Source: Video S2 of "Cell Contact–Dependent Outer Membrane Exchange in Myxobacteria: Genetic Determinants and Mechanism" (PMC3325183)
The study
Myxococcus xanthus is a rod-shaped soil bacterium that glides on surfaces using two systems, A (adventurous) and S (social) motility. Cells in contact on a surface can pass outer membrane lipoproteins to each other. The authors look for genes involved, including traA, and ask how strains affect one another when mixed.

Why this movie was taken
It is one of three matching movies of 1:1 mixtures of a nonmotile and an A-motile strain that differ in which strain carries a traA mutation. Here the nonmotile strain (A-S-, DK8601) has intact traA (Tra+), and the A-motile strain (A+S-, DW1415) carries the traA mutation (Tra-). The mixture was spotted on a nutrient agar pad (half-strength CTT with 3 mM CaCl2) and kept at 33°C for 48 h before filming. Single panel, phase contrast, 20x lens, no fluorescent marker, so the two strains are not distinguished by colour. One picture every 30 s for about 21 min. No scale bar or printed clock; M. xanthus cells are about 0.5 x 6 µm.

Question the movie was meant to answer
How do cells in this mixture behave, singly and in groups, two days after plating?

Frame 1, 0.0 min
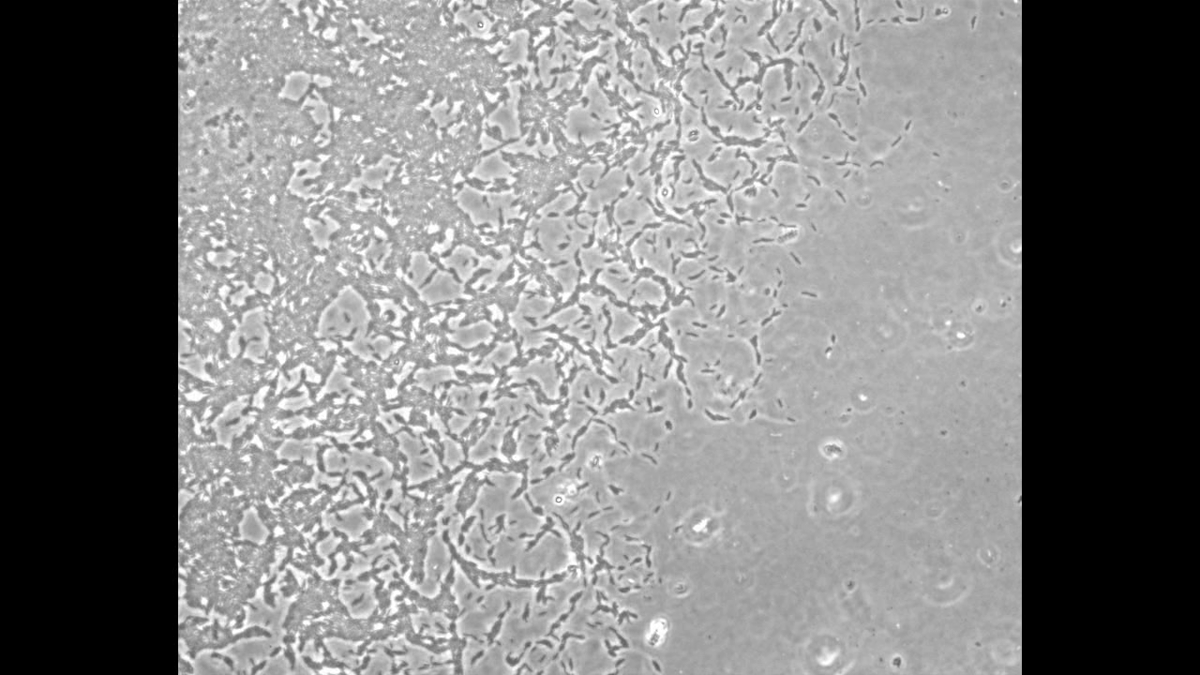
This is the edge of a *Myxococcus xanthus* colony, where two strains share one surface. Neither has S motility, which in wild type pulls grouped cells together with type IV pili. The A+S- strain should still glide by A motility, in which motor complexes in the cell envelope push against surface adhesions, moving cells along their long axis with periodic reversals. The A-S- strain can spread only by growth or by being pushed. Touching cells can exchange outer membrane lipoproteins, and other work shows that both partners need TraA. Here only the nonmotile partner has it, so exchange between strains should be blocked. The test is whether the A-motile cells still move and spread when physically mixed with nonmotile neighbours but cut off from this exchange.

After 48 h, the colony grades from a nearly confluent sheet, broken by cell-free gaps, into a mesh of branching strands a few cells wide, then scattered single rods and short end-to-end chains on bare agar. Aligned strands and isolated outlying cells suggest that A-motile cells have moved outward, probably following one another or old slime trails. Growth and pushing could contribute, and a still frame cannot show who is moving. Strain identity must be inferred from behaviour.

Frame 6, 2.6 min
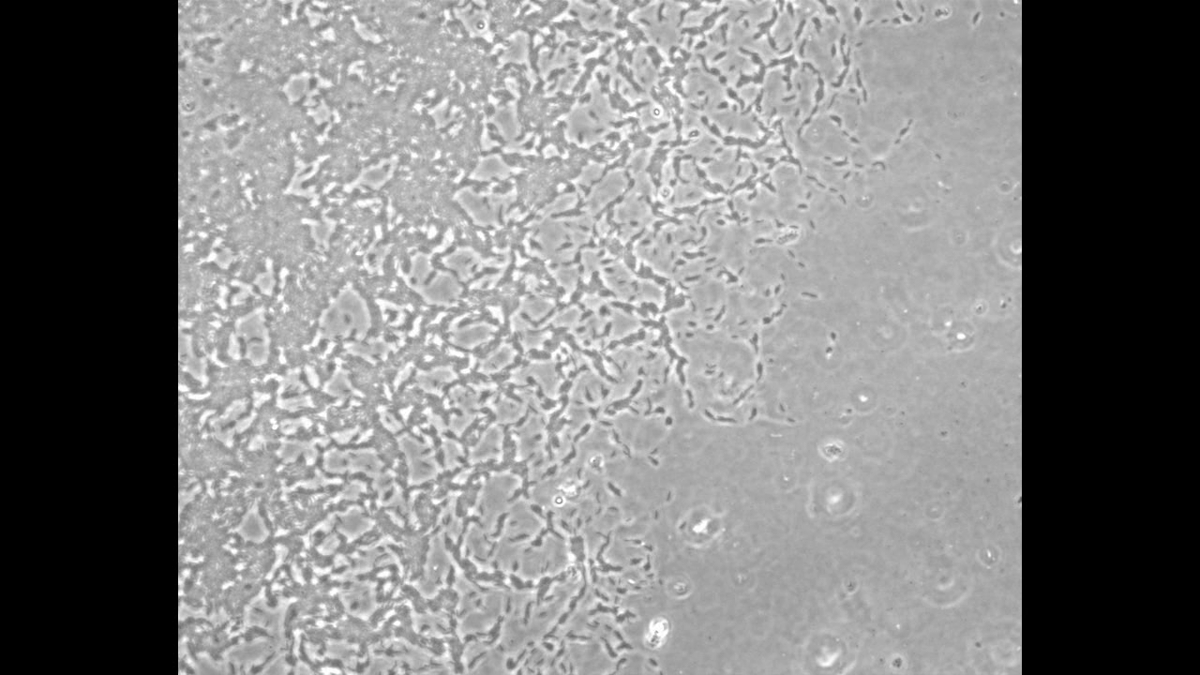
Cells in the mesh and sheet are gliding and rearranging, while the colony boundary stays put. Around the large ring-shaped clearing near the front, the long curved strand breaks into about three pieces within two minutes, and cells shift and regroup along its rim and inside. In the sheet, several gaps narrow or change outline as neighbouring cells slide into them, though the larger gaps persist. Growth is far too slow for this (*M. xanthus* takes hours to double), so A motility is the likely engine. The Tra- A+S- cells therefore probably remain active and push some nonmotile neighbours along.

Cells beyond the strands are active too. At 1.1-1.6 min one outlying rod comes apart into two short rods, end-to-end partners or perhaps newly divided sisters, which draw away from each other. Other outlying rods and chains hardly move, as nonmotile cells or paused A-motile cells would. Movement with exchange blocked fits the design, but only the matching mixtures can show whether TraA matters.

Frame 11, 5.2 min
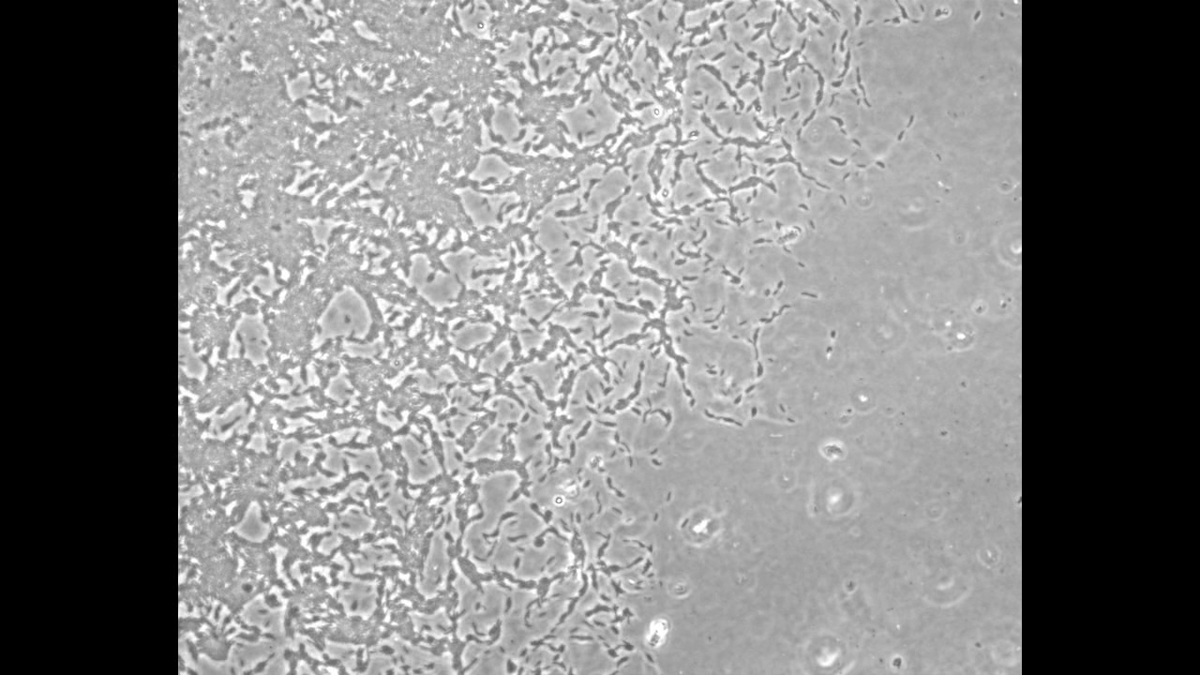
Motile cells keep reshuffling the mesh without advancing the colony edge, so gliding here mostly makes and breaks contacts between neighbours. Near the upper front, rods that lay apart now line up end to end, extending a branch a few cell lengths toward bare agar. Inside the ring-shaped clearing, a small group regroups into a hooked cluster, while the pieces of the clearing's lower rim rejoin into one uneven strand, so that break lasted only a minute or two. Following slime trails or aligning on contact could produce such strands, and reversals would help explain the lack of net outward movement; neither can be seen directly.

In the sheet, the largest gaps persist with only local edge changes. A focus shift midway sharpens the cells, so some apparent gap remodelling there is not movement. At the front, behaviour is mixed. Of the two short rods that separated beyond the strands, the outer one stops, while the inner one moves back toward the colony by about half a cell length; an end-to-end pair nearby hardly changes. Inward travel by a lone rod fits an A-motile cell and also shows why single-cell gliding need not spread the colony.

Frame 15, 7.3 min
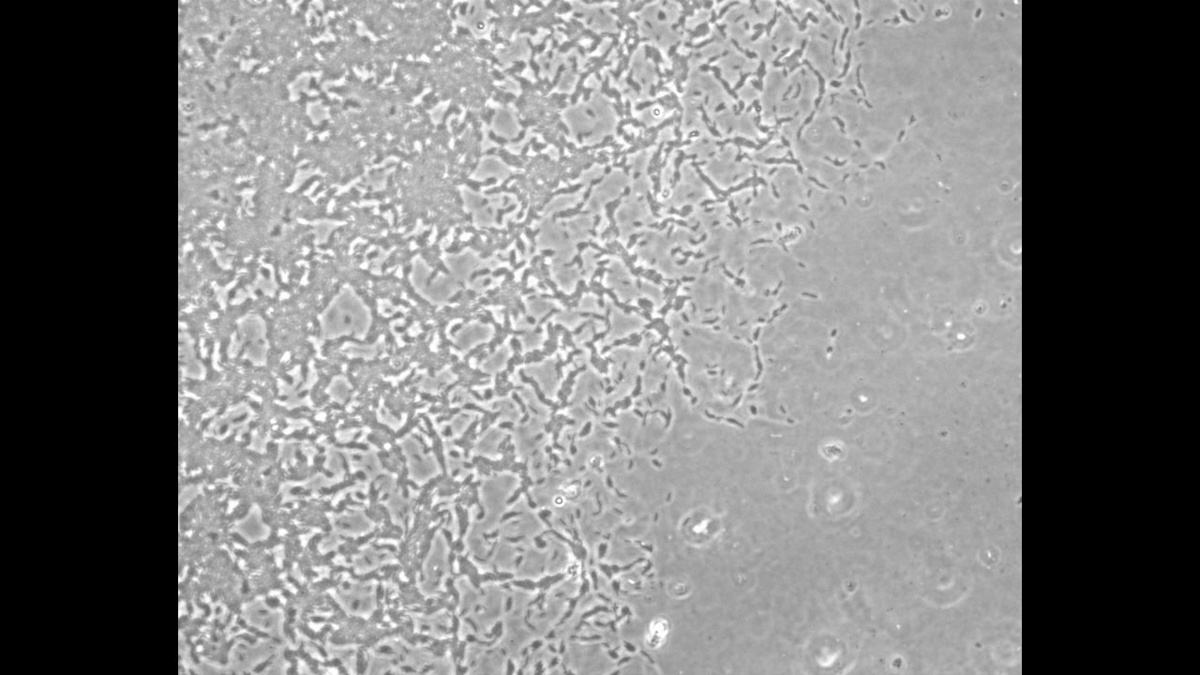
Motile cells are active in the dense part of the colony as well as along its strands. Beside the elongated gap at the sheet-mesh boundary, closely aligned cells form a finely streaked band, and their fine pattern changes between pictures while the band itself covers about the same area as before. Cells are thus probably sliding along one another within an existing crowd rather than filling open space; slow softening of focus also makes the streaks look more continuous. Gliding on a crowded surface forces rods to line up side by side, perhaps dragging nonmotile neighbours. It needs no pili, and with exchange blocked it fits the Tra- strain using its own motors.

Nearby, the largest gaps keep their outlines. At the upper front, the branch that had lengthened by end-to-end alignment partly breaks up again, while neighbouring cells form a smoother arc around a small clearing. Contacts there are thus short-lived, with no lasting outward advance. Rods in the chains along the front also continue to shift, though less than cells in the mesh, while a few isolated rods beyond them stay still.

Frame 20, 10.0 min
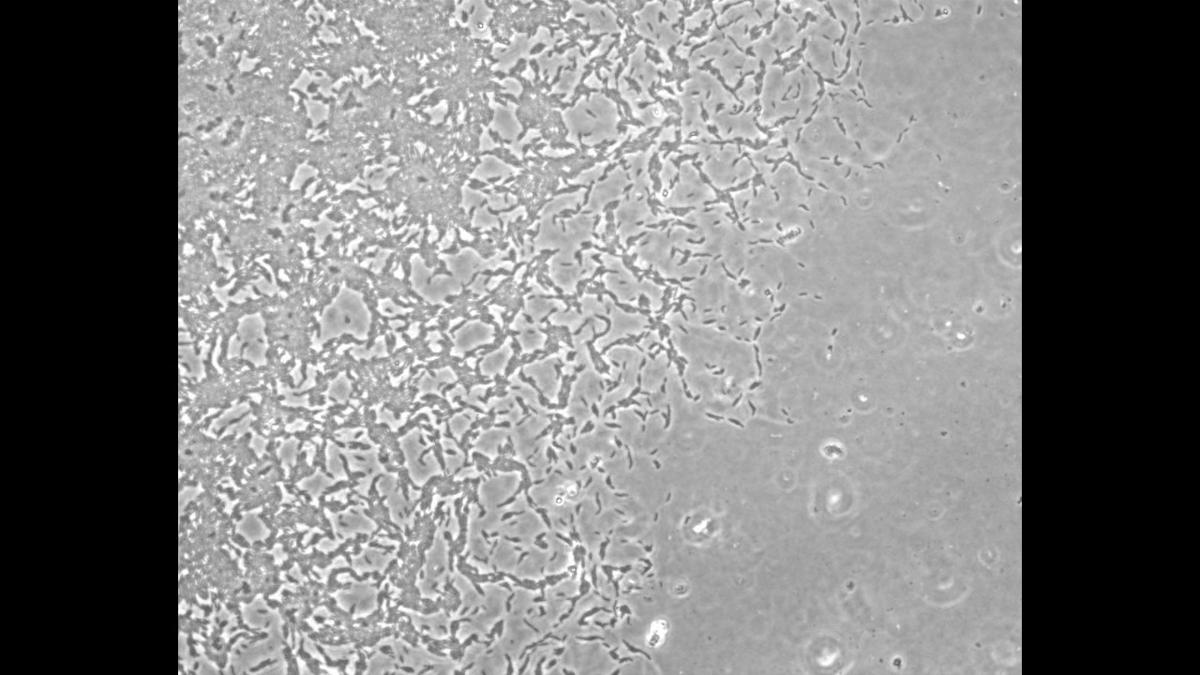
Cells keep exchanging places within the mesh while much of its larger framework survives, so the strands look less like fixed structures than routes that cells join and leave. The dense, streaked band at the sheet-mesh boundary persists and covers about the same area; the small gaps that appear in it owe much to a focus change, so its cells have not clearly dispersed. In the mid-mesh, cells gather into a curved, hooked strand.

Beyond the front, a lone long rod that had been motionless comes apart between 8.4 and 10.0 min into two rods about 4 µm long, which move away from each other along nearly the same line. They may be end-to-end partners or newly divided sisters, and their separation over bare agar, with no neighbour to push them, is probably A-motile gliding by one or both.

A-motile cells gliding, reversing and realigning on contact could produce this turnover; slower-moving or nonmotile cells may stabilise the lasting strands. The largest gaps in the sheet and the lower rim of the ring-shaped clearing change little. Motility therefore continues to redistribute cells locally, without evident colony advance.

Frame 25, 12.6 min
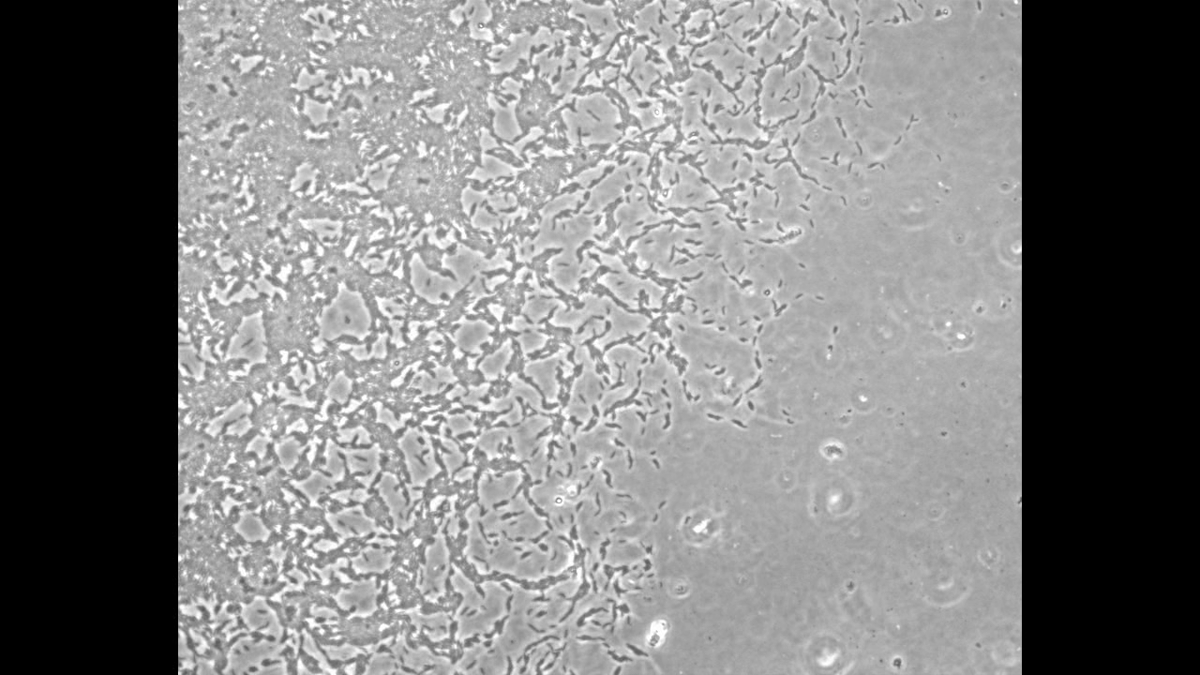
Gliding keeps remodelling the mesh locally, and two days after plating the mixture still shows no net advance. In the mid-mesh, the hooked strand that had just gathered loosens into shorter groups, so it lasted only a few minutes. Scattered cells shift inside the ring-shaped clearing while its lower rim stays intact. Near the upper front, cells regroup around a more open, rounded clearing. Such quick joining and leaving suits A-motile cells that glide, meet neighbours and reverse, without pili to hold groups together.

In the sheet, small gaps change shape as rods along their edges shift. The largest keeps its position, outline and the rods inside it, but in the other large gap the cells at the side move and a single slanted rod now lies in the middle, so such spaces are not closed to traffic. Beyond the front, the inner of the two rods that had separated turns and moves about 2 µm toward the colony, away from its partner. Gliding single cells thus travel inward as well as outward. Blocked exchange has not visibly stopped movement, but whether it changes the number of moving cells needs the matching mixtures.

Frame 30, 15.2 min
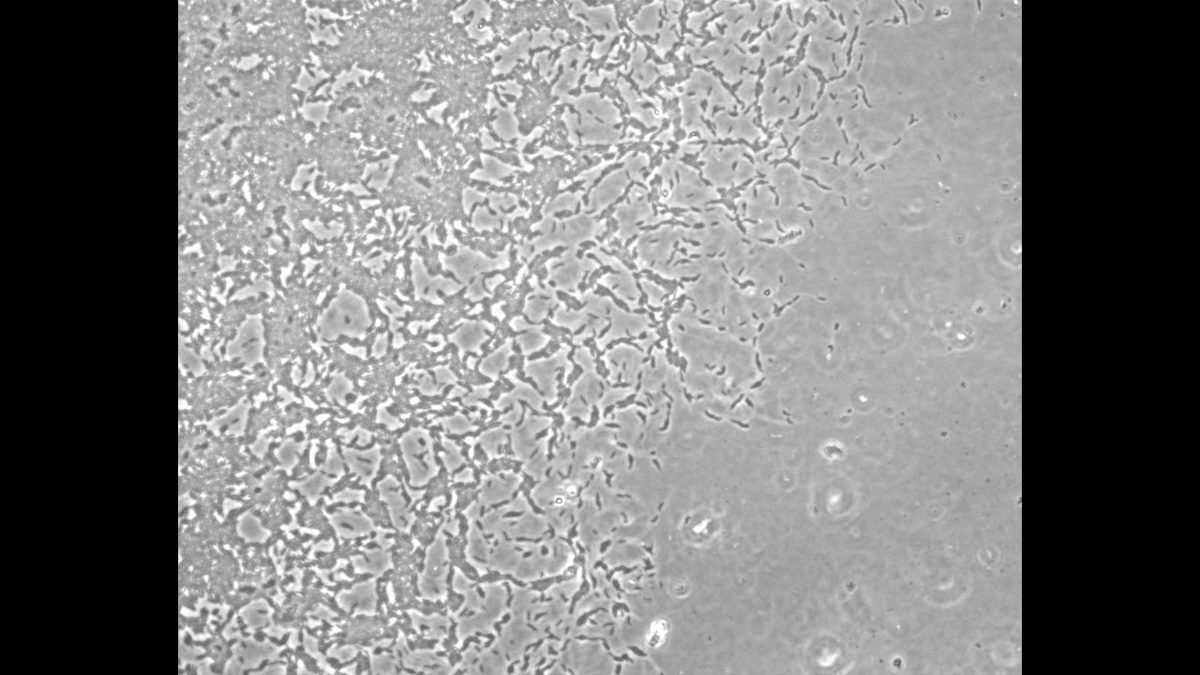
Gliding cells keep reworking contacts along the strands and gap edges, while some cells with open agar around them go nowhere. In the largest gap in the sheet, the rods hold position to within about 0.5 µm and keep their orientation for the whole interval, yet small gaps a few cell lengths away narrow, merge or reopen within a minute. An A-motile rod needs no neighbour to glide, so crowding cannot explain this stillness. These rods are therefore probably A-S- cells, or A-motile cells in a long pause. The other large gap behaves differently: its single rod tilts, and a second comes to lie almost end to end with it.

Beyond the front the two behaviours lie side by side. The inner of the two separated rods travels back and meets the nearest front chain, which is A-motile behaviour, while another isolated rod close by does not move at all. Near the upper front, the strand pointing outward splits into shorter groups, while rods close to the edge line up end to end. The ring-shaped clearing loses part of its upper rim but keeps most of its lower one. The Tra- cells probably supply this turnover, still without advancing the colony edge.

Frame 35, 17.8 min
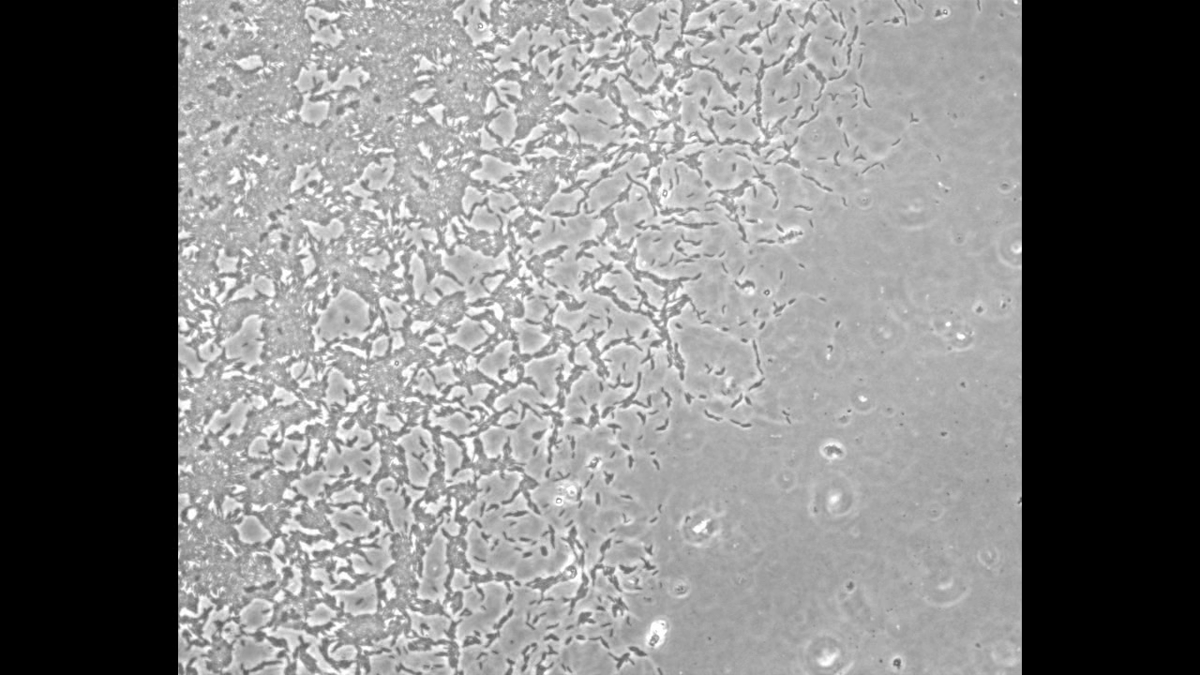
Gliding cells pack more tightly into parts of the sheet while opening space elsewhere, so movement redistributes a crowded population rather than thinning it. Beside the upper part of one of the two largest gaps, cells fill several small spaces and form a nearly continuous patch. Further down the sheet, neighbouring gaps join as the cells between them move aside, leaving rods lying inside.

The rods in the largest gap stay put while its rim shifts. In the other large gap, the two rods that lay end to end part: one moves to the rim, the other stays near the middle. Rods in the same kind of open space thus differ sharply, which favours two kinds of cell, probably A+S- movers and A-S- non-movers, although long-paused A+S- cells remain possible.

Near the upper front, rods assemble into a long, straight strand running into a junction. Local alignment between gliding cells probably rebuilds such strands without pili. Along the front, rods in the chains change partners, and the outer member of an isolated pair creeps about 1 µm further from its partner. The colony edge does not advance, so active Tra- cells are still not producing visible net spread on this timescale.

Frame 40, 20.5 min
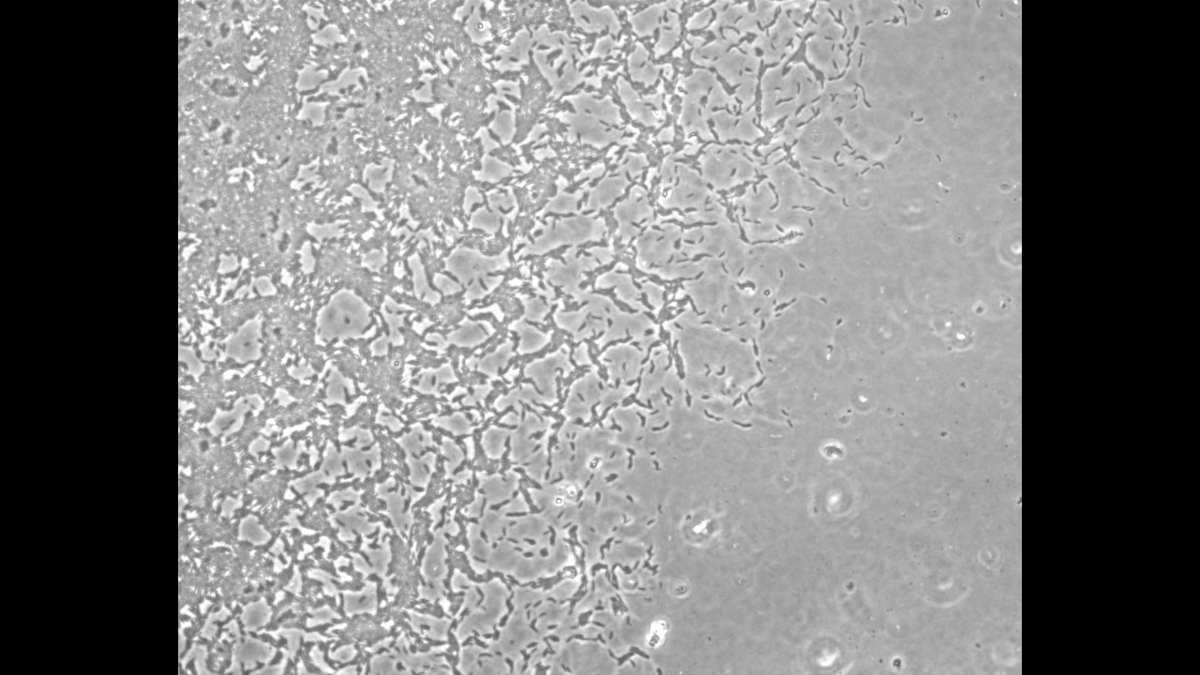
The A-motile cells are still remaking strands near the end of the movie, while a second set of cells stays put. Between the upper front and the ring-shaped clearing, rods that lay in separate groups link into a nearly continuous bent strand, whereas the straight strand at the upper front loses cells near its junction. In the sheet, cells intrude into a tall gap and small neighbouring gaps merge.

The central rod in each of the two largest gaps hardly moves. Those in the largest have kept their places for about 20 minutes, so long-paused A+S- cells are a less attractive explanation for them, though still possible. At the front, some rods are equally fixed, others regroup within chains, and the outer member of the isolated pair creeps on by about a micrometre. Its length has stayed the same while it moved, so it is travelling and not growing outward.

Over about 20 minutes, the mixture thus behaves as probably active Tra- cells moving among still Tra+ cells, without visible edge advance. One-way TraA evidently does not abolish gliding here; whether it preserves motility that matched Tra+ mixtures lose needs the companion movies.

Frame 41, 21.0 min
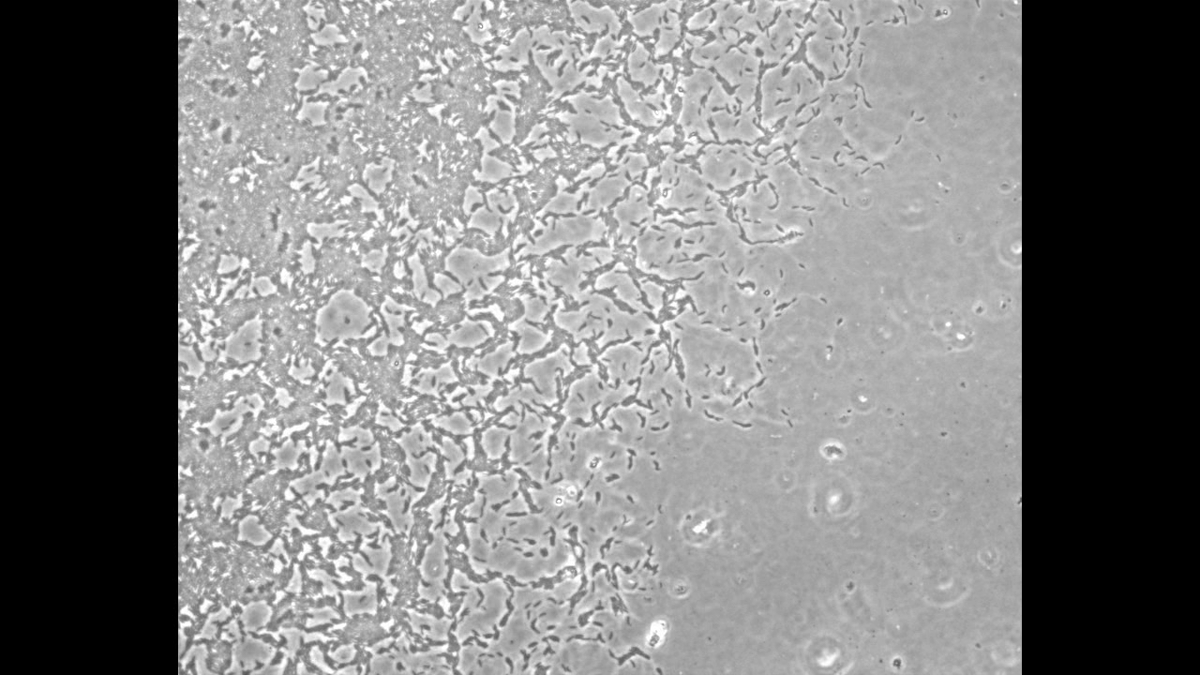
Only short, local movements occur in this last half minute. In the sheet, a rod at the rim of a gap just below the largest one slides about a micrometre into its narrow upper neck, and cells along the edges of small neighbouring gaps shift slightly. In other work, individual A-motile cells on agar glide at about 4 µm per minute (PMC2230681), so shifts of less than a cell length are what active gliding should give over 30 s. Strands in the mesh and the colony edge look essentially unchanged.

The rods in the largest gap again stay put. Half a minute of stillness says little alone, but it extends what they have done through the whole movie. With exchange blocked, nonmotile cells should not gain motility proteins from their neighbours, so the movers are probably A+S- Tra- cells, still active beside Tra+ ones.

